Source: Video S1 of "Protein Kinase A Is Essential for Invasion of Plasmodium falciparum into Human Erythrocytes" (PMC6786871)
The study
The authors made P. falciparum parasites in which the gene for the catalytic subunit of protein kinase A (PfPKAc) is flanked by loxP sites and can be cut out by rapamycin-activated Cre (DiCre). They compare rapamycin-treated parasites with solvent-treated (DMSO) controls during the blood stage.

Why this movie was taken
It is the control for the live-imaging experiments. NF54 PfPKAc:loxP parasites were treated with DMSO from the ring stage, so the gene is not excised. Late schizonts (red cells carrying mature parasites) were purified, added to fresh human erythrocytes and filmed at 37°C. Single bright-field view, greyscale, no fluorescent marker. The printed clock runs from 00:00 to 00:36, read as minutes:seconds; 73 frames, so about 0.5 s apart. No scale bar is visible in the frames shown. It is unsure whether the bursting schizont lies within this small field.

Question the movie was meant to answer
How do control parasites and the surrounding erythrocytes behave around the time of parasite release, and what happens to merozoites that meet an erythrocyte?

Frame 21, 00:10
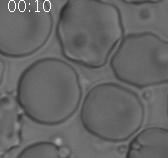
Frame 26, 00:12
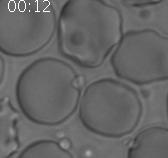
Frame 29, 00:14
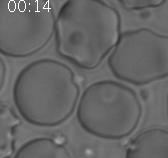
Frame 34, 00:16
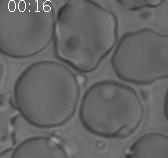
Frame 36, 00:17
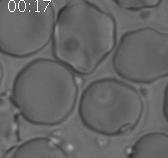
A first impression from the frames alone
Reversible pulls are followed by a pause and a one-way loss of the merozoite at one point of the rim, probably an invasion. Seen: the rim dents and recoils around 00:11, 00:12 and 00:14. The deepest pull comes at 00:15 (frame 31), with the parasite inside the outline and creases running into the cell. By 00:16 the rim is smooth again. The parasite then stays at one point while its visible part shrinks (frames 34-40), and nothing reappears outside by frame 73. Established: deformation, then a rest, then entry is the usual order in wild-type invasion. Inference: the one-way loss marks entry. The parasite inside and the tight junction are not resolved, so sinking out of focus remains the main alternative.

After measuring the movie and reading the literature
A malaria parasite enters a red cell
In one filmed event a control malaria parasite tugs repeatedly on a red cell, pauses for about a second and a half, and then sinks through the cell's edge over roughly six seconds; the paper's own figure already labels this same event as an invasion.

The reader's event is real and most likely read correctly, and it is the event the authors chose to illustrate invasion. It is one merozoite on one cell in one movie; no second control movie was available, and decisive tests (z-stack, label, follow-up to ring stage) cannot be run on these files.

A merozoite reaches the rim of the left erythrocyte at about 00:05 and sits just outside it. From frame 22 the rim dents and recoils several times. In frame 31, the deepest pull, the parasite lies within the outline and two creases run into the cell. In frames 33-35 it is back outside at full size, a rest of about 1.5 s. Then, at one rim angle, its visible area falls from 48 to 4 pixels between frames 34 and 40, and its bright point moves from 4 pixels outside the rim to 1 pixel inside. A notch persists there and closes by frames 46-48. Nothing bright returns outside the free rim to frame 73.

The main worry was sinking out of focus. Field-wide defocus is excluded: the focus score is flat and other merozoites stay bright. Movement of this parasite alone is harder to exclude. A merozoite over the central cell stays visible through focus changes for most of frames 29-55, but it too is finally lost at the rim, so disappearance alone proves little. The weight rests on inward movement at a fixed place and the closing notch.

Some measurements do not help. Mean brightness inside the site falls during closing, and the blob signal inside the rim leaks from outside. The upper cell presses beside the site from about frame 35 and confounds both. No parasite body, tight junction or vacuole is resolved.

The source figure adds the later fate. Fig 4D panel i shows the same cell at matching times, then echinocytosis at 1:12 and recovery by 4:05. Knockout merozoites can cause echinocytosis without entry, so this supports rather than proves it. In the two knockout movies, 0 of 2 shows completed entry in the frames sampled. Within the control movie, a second merozoite deforms the central cell and ends up outside again, so pulling does not always lead to entry.

The order is textbook: wild-type invasions show contact, deformation and rest (9-13 s), then internalisation (10-11 s), and light-sheet imaging resolves the recoil before entry. Nothing is left as new.

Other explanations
1. This merozoite alone moves out of focus or slides under the cell (about 3%). For: single plane; in the same movie a merozoite over the central cell reaches its rim and is lost from view around frames 56-60 without obvious entry, so loss from view alone is not proof. Against: that merozoite stays visible as a disc, ring or bright spot through most of frames 29-55 as its focus changes; ours shrinks in place, moves inward and leaves a closing notch. Echinocytosis later supports entry but does not prove it, since 5.7% of attached knockout merozoites caused it without entering; the authors did not see that prolonged non-invading form in controls.
2. Detachment (about 1%). For: a second merozoite on the central cell's lower rim deforms its host (frames 31-37) and is outside again by 38. Against: nothing bright leaves the site.
3. Hidden by the upper cell (about 1%). For: contact beside the site from about frame 35. Against: the notch lies below the contact, and the rim in frames 60-73 has nothing outside it.
Field-wide defocus or editing: excluded by the measurements in checks.

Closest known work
PMC6786871 (opened): the same event in the same movie, labelled invasion; nothing in the observation is left as new. PMC4344246 (passages opened): same order in many wild-type invasions, with contact, deformation and resting, then internalisation and echinocytosis; differs by having many events and inhibitors. PMC8206130 (passages opened): lattice light-sheet imaging of the same order with a final recoil before internalisation; resolves the vacuole, which is not resolved here. PMC6530879 (passages opened): independent PKAc knockout, deformation without invasion. PMC2816683 and PMC5333951: abstracts only.

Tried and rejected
First polar fit with a wide radius range jumped to neighbouring cells and was discarded. The brightest-pixel tracker is not used at frame 31 (latched on a crease) or after frame 40 (near background). Mean inside brightness went against a bright internal parasite and is reported as such. Blob contrast inside the rim is rank 1 of 72 after closure but also before entry, so it is only weak support. Global defocus tested and rejected.

